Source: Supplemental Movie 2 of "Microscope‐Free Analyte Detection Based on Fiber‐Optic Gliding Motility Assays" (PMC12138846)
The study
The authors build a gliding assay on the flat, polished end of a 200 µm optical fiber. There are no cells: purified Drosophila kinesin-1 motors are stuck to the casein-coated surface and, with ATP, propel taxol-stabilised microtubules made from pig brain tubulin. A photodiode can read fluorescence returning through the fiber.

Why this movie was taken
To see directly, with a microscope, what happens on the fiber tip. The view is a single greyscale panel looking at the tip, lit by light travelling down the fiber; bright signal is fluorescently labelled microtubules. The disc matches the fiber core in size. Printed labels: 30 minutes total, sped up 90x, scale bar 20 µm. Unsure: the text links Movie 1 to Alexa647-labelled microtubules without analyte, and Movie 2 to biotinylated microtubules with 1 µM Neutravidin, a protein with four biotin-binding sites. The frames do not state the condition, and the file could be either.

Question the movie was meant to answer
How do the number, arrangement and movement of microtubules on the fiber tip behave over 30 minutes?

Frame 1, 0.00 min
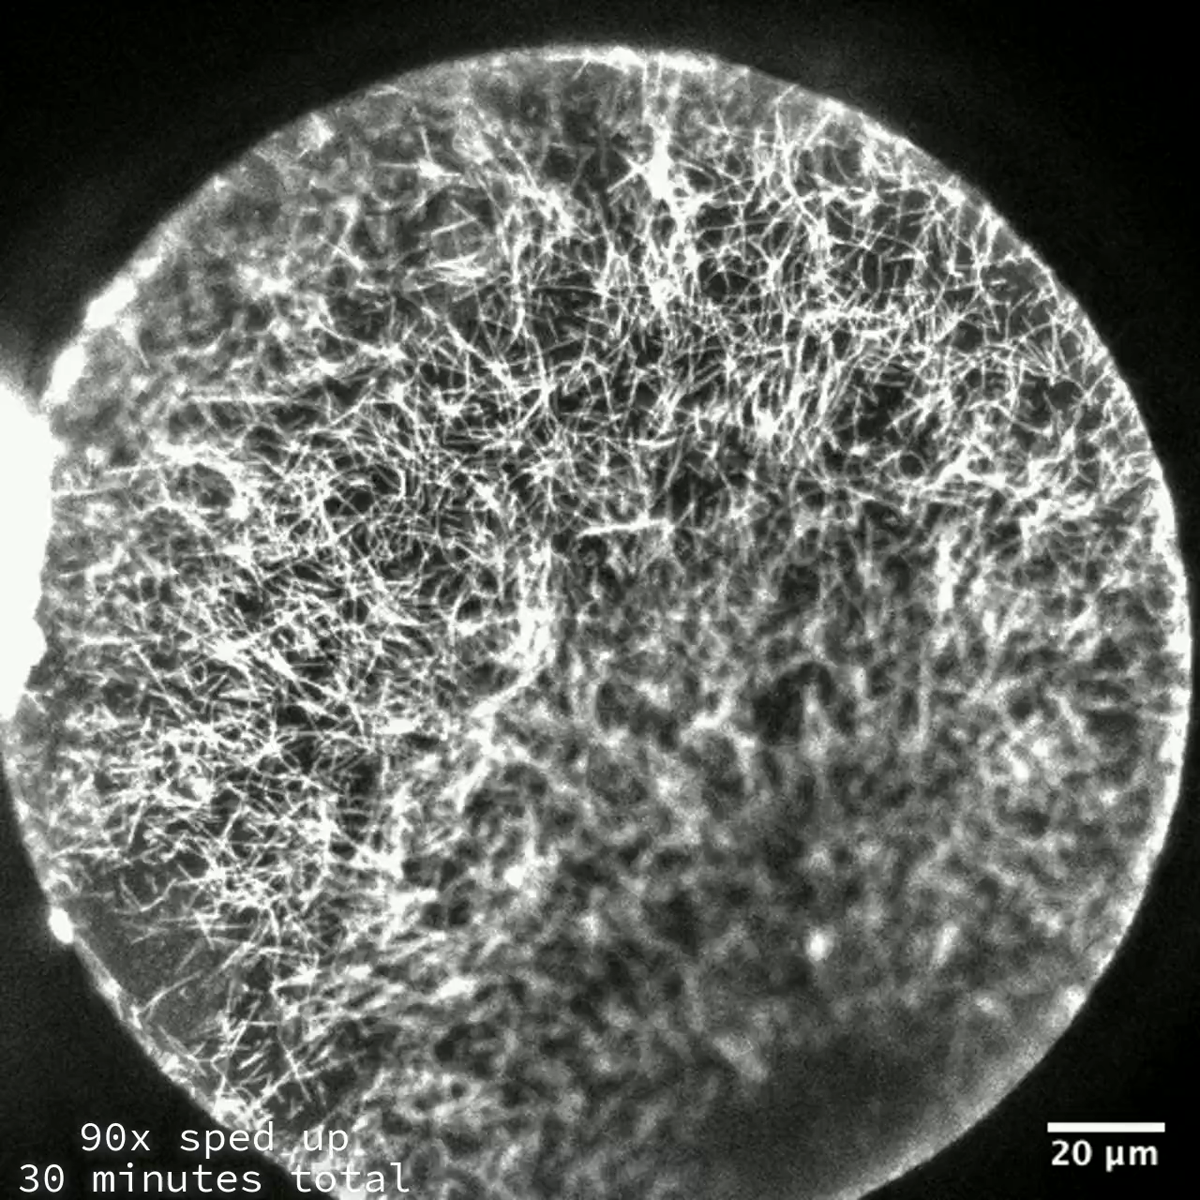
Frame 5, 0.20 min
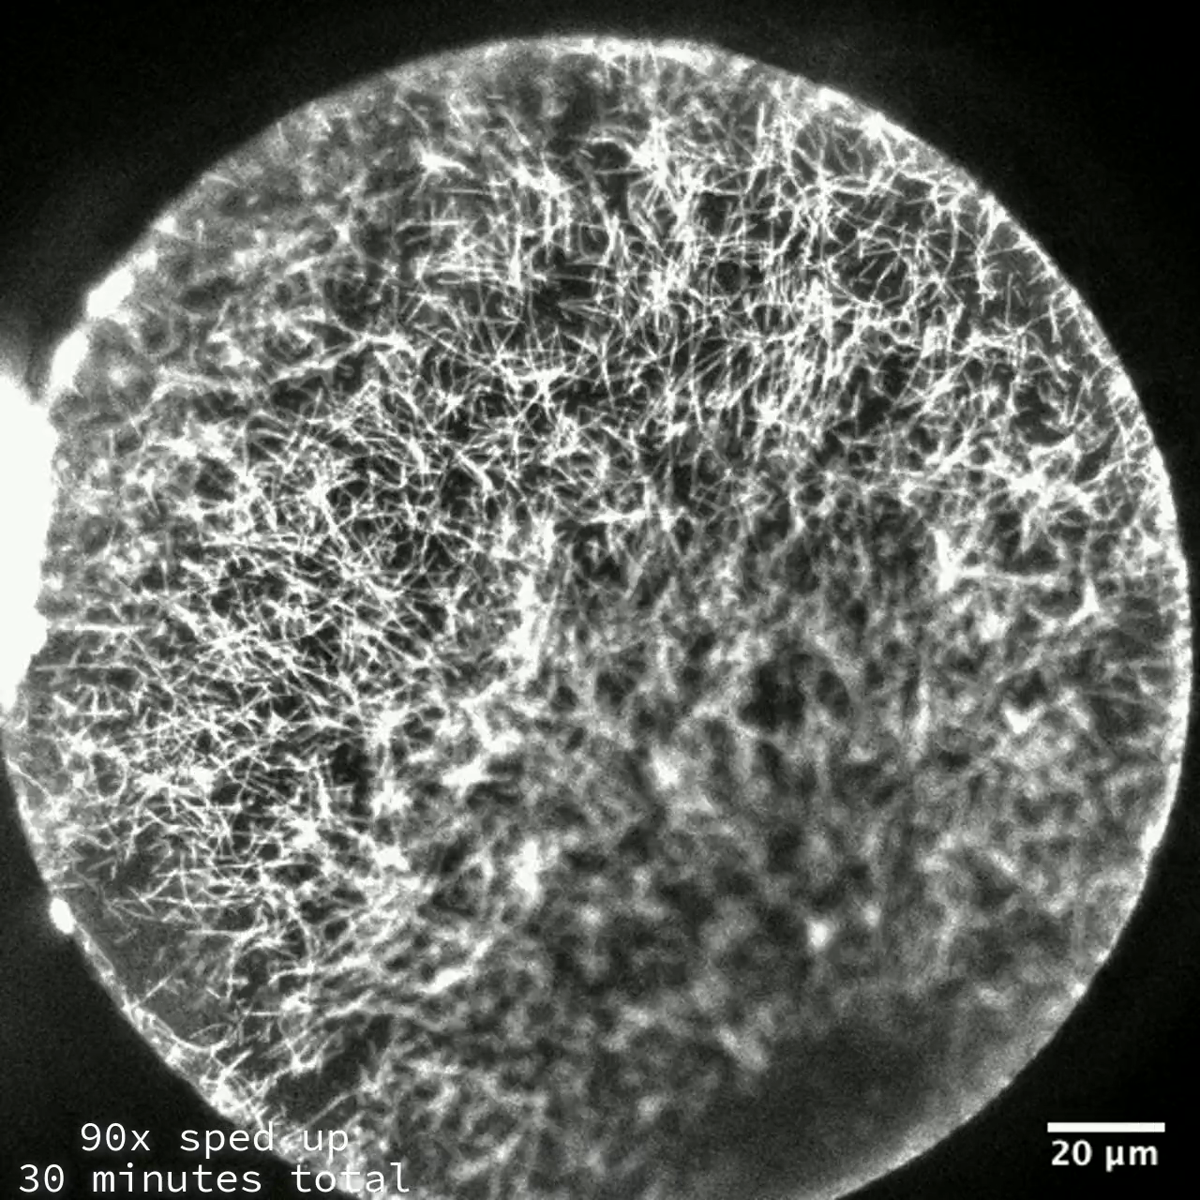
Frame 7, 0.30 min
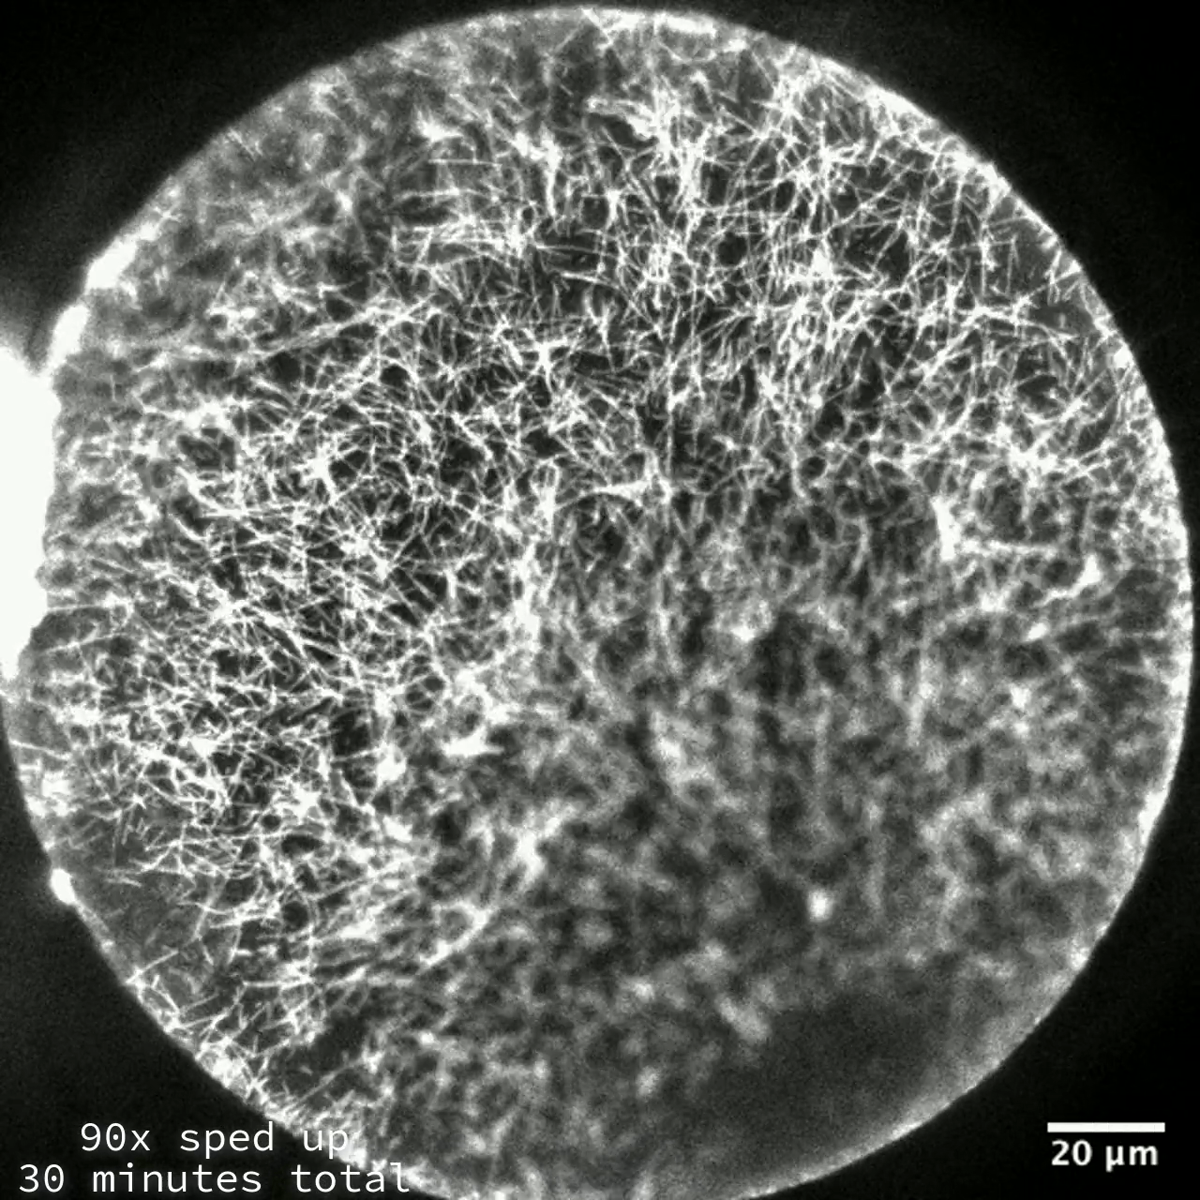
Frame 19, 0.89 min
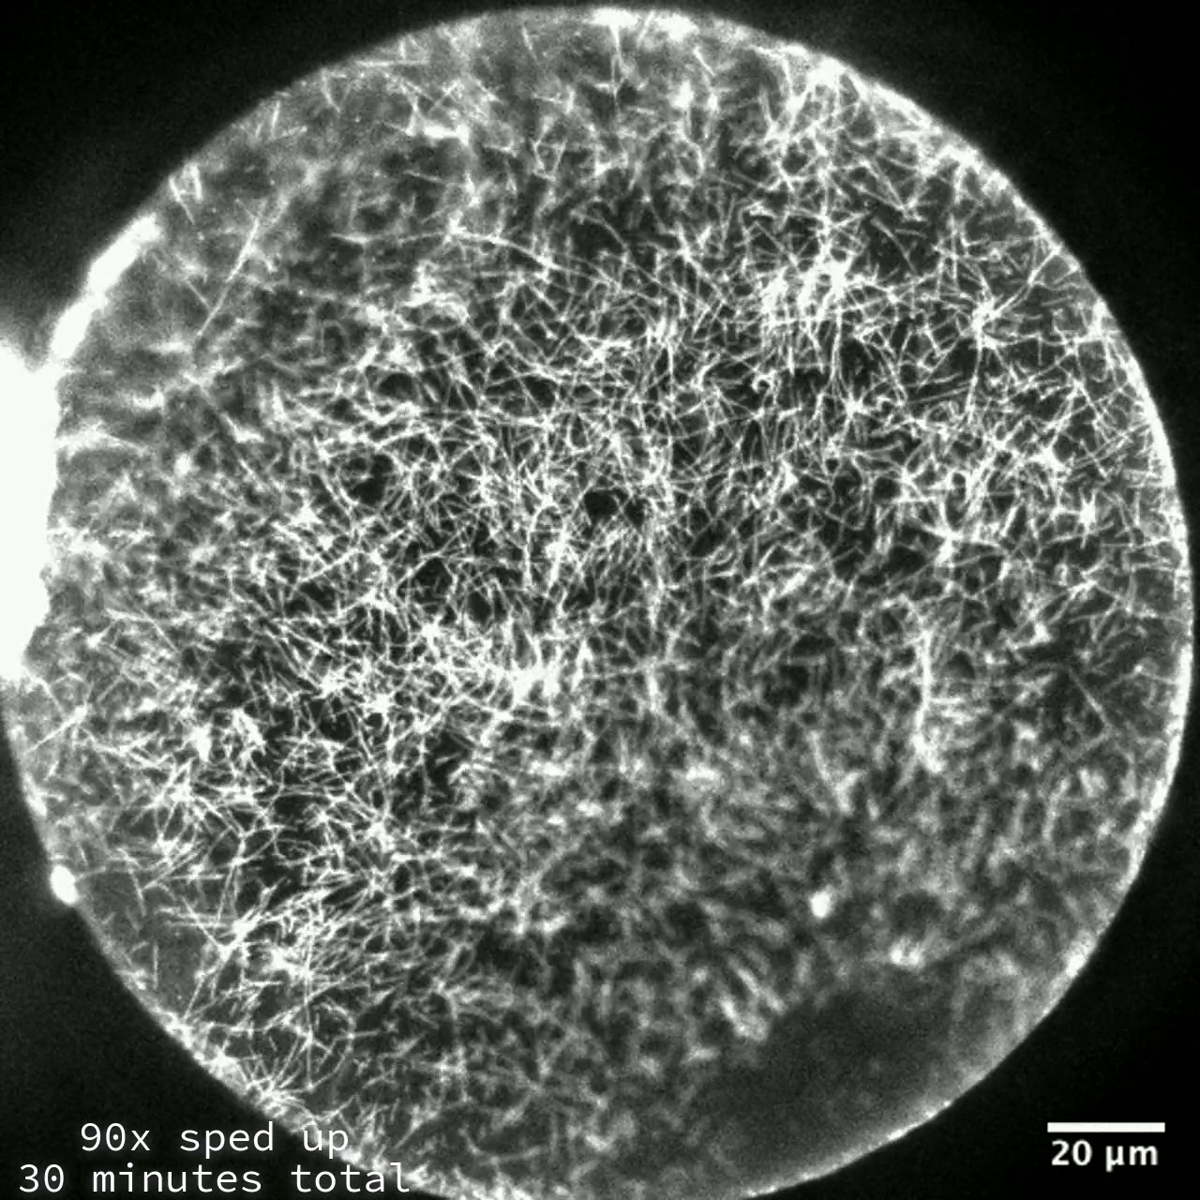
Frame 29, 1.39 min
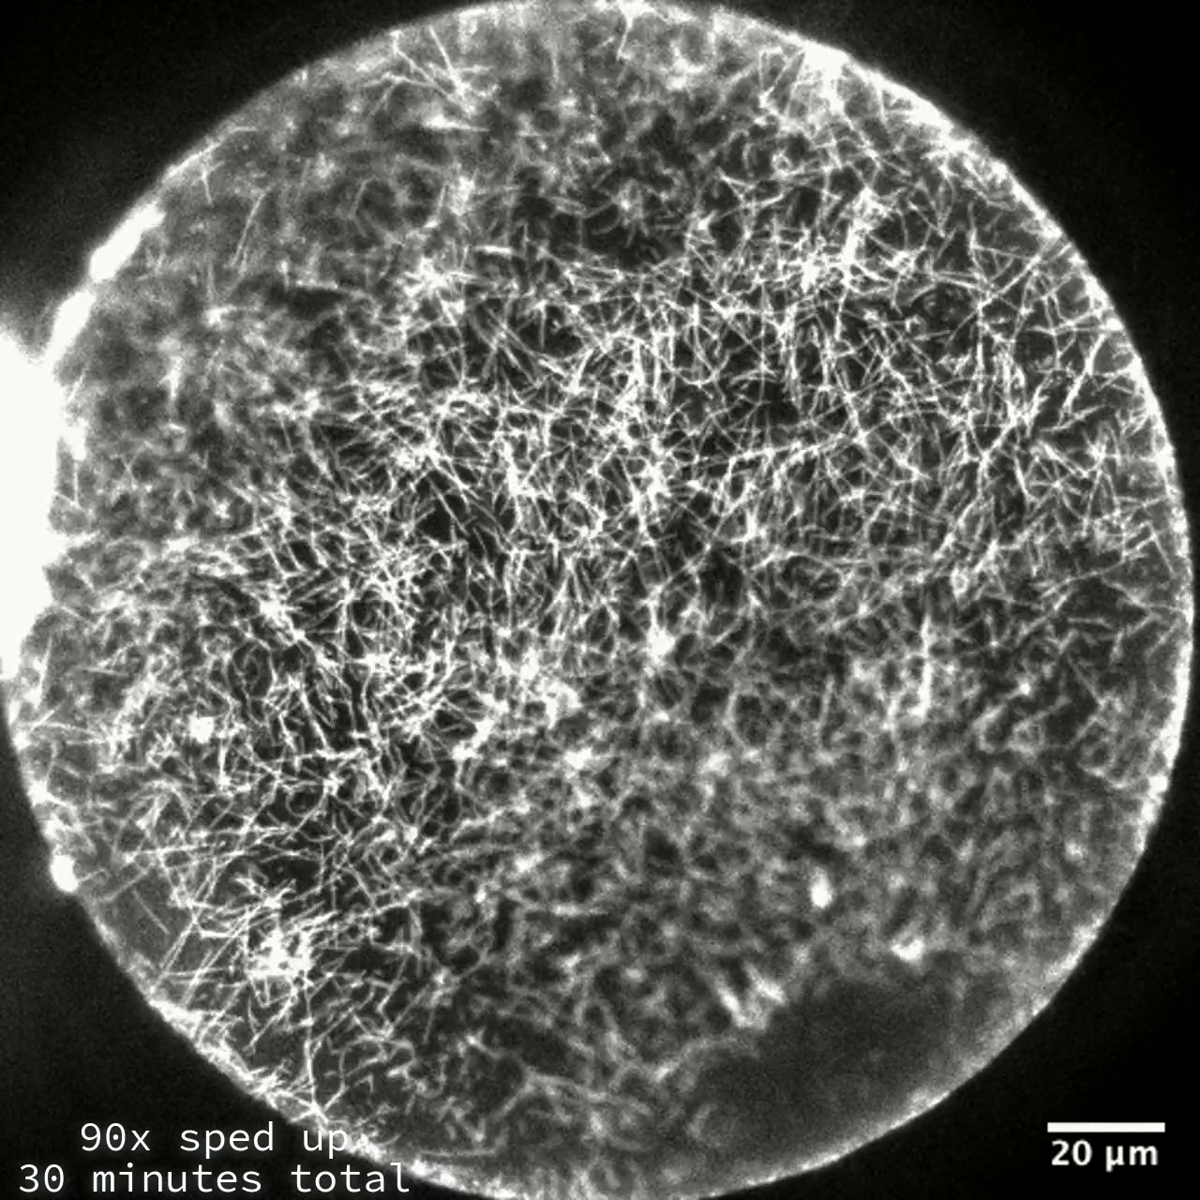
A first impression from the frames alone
Filaments are lost roughly first-order and more slowly than unhindered exit at the rim predicts. From the notes' measurements, filament length per area is about 0.8, 0.7, 0.5, 0.33 and 0.17 of the start at 3.2, 4.8, 8.9, 16.5 and 30 min. That corresponds to a nearly constant loss of about 0.06-0.08 per minute, a time constant of about 13-17 min. Inference: a constant fractional rate while density falls about sixfold suggests each filament is lost independently of crowding. Simple geometry gives a mean distance to the edge of about 85 µm for straight paths on a 100 µm radius disc, about 4 min at 0.35 µm/s. If every filament reaching the rim fell off, the layer should thin about three times faster. Some must be turned back, held at the rim, stalled, replaced by landing, or on curved paths.

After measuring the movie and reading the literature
Filaments leave the fiber tip slower than expected
Gliding microtubules leave the fiber tip more slowly than straight runs to the edge would allow, probably because some come back from the rim, some pause and paths bend; the paper already plots this loss and models the return.

Two parts of this finding fail. A single constant loss rate is not shown: intensity loss slows from 0.086 to 0.033 per minute, while ridge-length loss speeds up from 0.048 to 0.105. Independence from crowding therefore cannot be told, and overlap-corrected counts were not possible in dense frames.

The slow loss itself is real in this one movie. Disc intensity ends at 0.255 of its start, 0.18 after dark correction.

After 15 minutes, movers glide at about 0.3 µm/s and headings decorrelate over about 50-60 µm. In simulation, straight paths to an absorbing rim empty the disc with a 1/e time of 5.3 minutes, and measured curvature extends this to only 7.9. Something else slows exit.

Stalling is part of it, but less than I first thought. Linked filaments suggest that 31-53% are slow, rising with time. Linking favours stationary filaments. Without linking, 926 of 15,824, 1,992 of 15,816 and 2,266 of 14,255 detections are in the same place six seconds later, or about 9-21% after correction with planted filaments. Early images keep only 0.04-0.05 correlation after 95 seconds, against 0.19 late. With 10-20% paused and a fully absorbing rim, the simulated tip still empties too fast.

Return to the core is the other part. Of 58 strict tracks beyond 85 µm, 24 head outward and 8 inward, a ratio of 0.33 (0.13-0.68); a fully absorbing rim predicts about 0.05. Combining modest pausing, 3% stuck filaments and 65-80% detachment per rim contact roughly reproduces the curve and this ratio. Return without pausing also fits the curve, so one curve cannot apportion causes. Whether inward filaments turned, returned from cladding or landed is untested, as is the cause of stalling.

The paper already contains the core. Fig. 2C plots this decay. Its equations include re-joining by turning back and re-landing, and Fig. S1 and Methods simulate the disc with 0.8 boundary detachment. Fig. S2 shows 1.5% loss without ATP. Fig. 3 gives about 12 minutes at 310 nm/s, as here. The speed in this movie is well below the 700 nm/s of Fig. S7B. I found no passage on stalled filaments. Nearest other paper opened, PMC8866476, treats path persistence, not exit.

The other movie also loses its unbundled population slowly, in another condition. What is left as new is a rough measurement of stalling and curvature on one fiber tip.

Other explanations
1. Straight runs to an absorbing rim: rejected; filaments remain at 30 min.
2. Curvature alone: unlikely (<5%); needs about 10 µm decorrelation, measured 50-60 µm.
3. Pausing alone with an absorbing rim: about 10%. Tracker-derived rates fit loosely (1/e 19.6 min, slower than seen), but the unbiased stalled share is too low, and an absorbing rim predicts in/out 0.05 beyond 85 µm against 0.33 (CI 0.13-0.68).
4. Rim return alone: about 15%. Half turned back and no pausing gives 0.82, 0.75, 0.57, 0.35, 0.15 with in/out 0.48, inside the interval; it leaves the late stalled filaments out.
5. Bleaching or detachment without gliding: minor; the no-ATP controls lose about 1.5% in 30 min.
6. Slow motors: 0.29 µm/s here against about 0.7 µm/s in Fig. S7B accounts for slow decay in absolute time, not the excess over straight exit at the measured speed.
7. Loss independent of crowding: cannot tell; the rate trends disagree by measure.

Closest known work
PMC12138846 (source, opened): same decay, disc geometry, simulation, rim return and re-landing. Left over: a rough measurement of path curvature, late stalled share and in/out ratio on one tip; no new mechanism.
PMC8866476 (opened): cites gliding path persistence of 0.1-0.5 mm and simulates its origin; our 50-60 µm is a cosine decorrelation on a crowded tip; no exit kinetics in the passages read.
PMC11222286 (not opened, abstract): escape of run-and-tumble particles depends on turning and boundary behaviour; no filaments.
PMC3108588 (not opened, abstract): casein passivation changes support and speed of gliding; no edge loss.

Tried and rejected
Pausing as a sufficient cause: withdrawn after the tracking-free test and new simulations. Single-rate fit of ridge length: threshold-dependent. First tracker: apparent decorrelation 16-33 µm from one-step noise, replaced by multi-lag chords. All-window in/out beyond 85 µm (0.44) may include wrong links; replaced by strict tracks. No duplicate frames among those decoded; frame shifts up to about 45 px corrected. Planted filaments were detected in only 28-60% of cases and re-found in 64-82% once detected, so absolute shares are rough. Ridge script failed once. Searches found no closer edge-escape or stalled-fraction study.

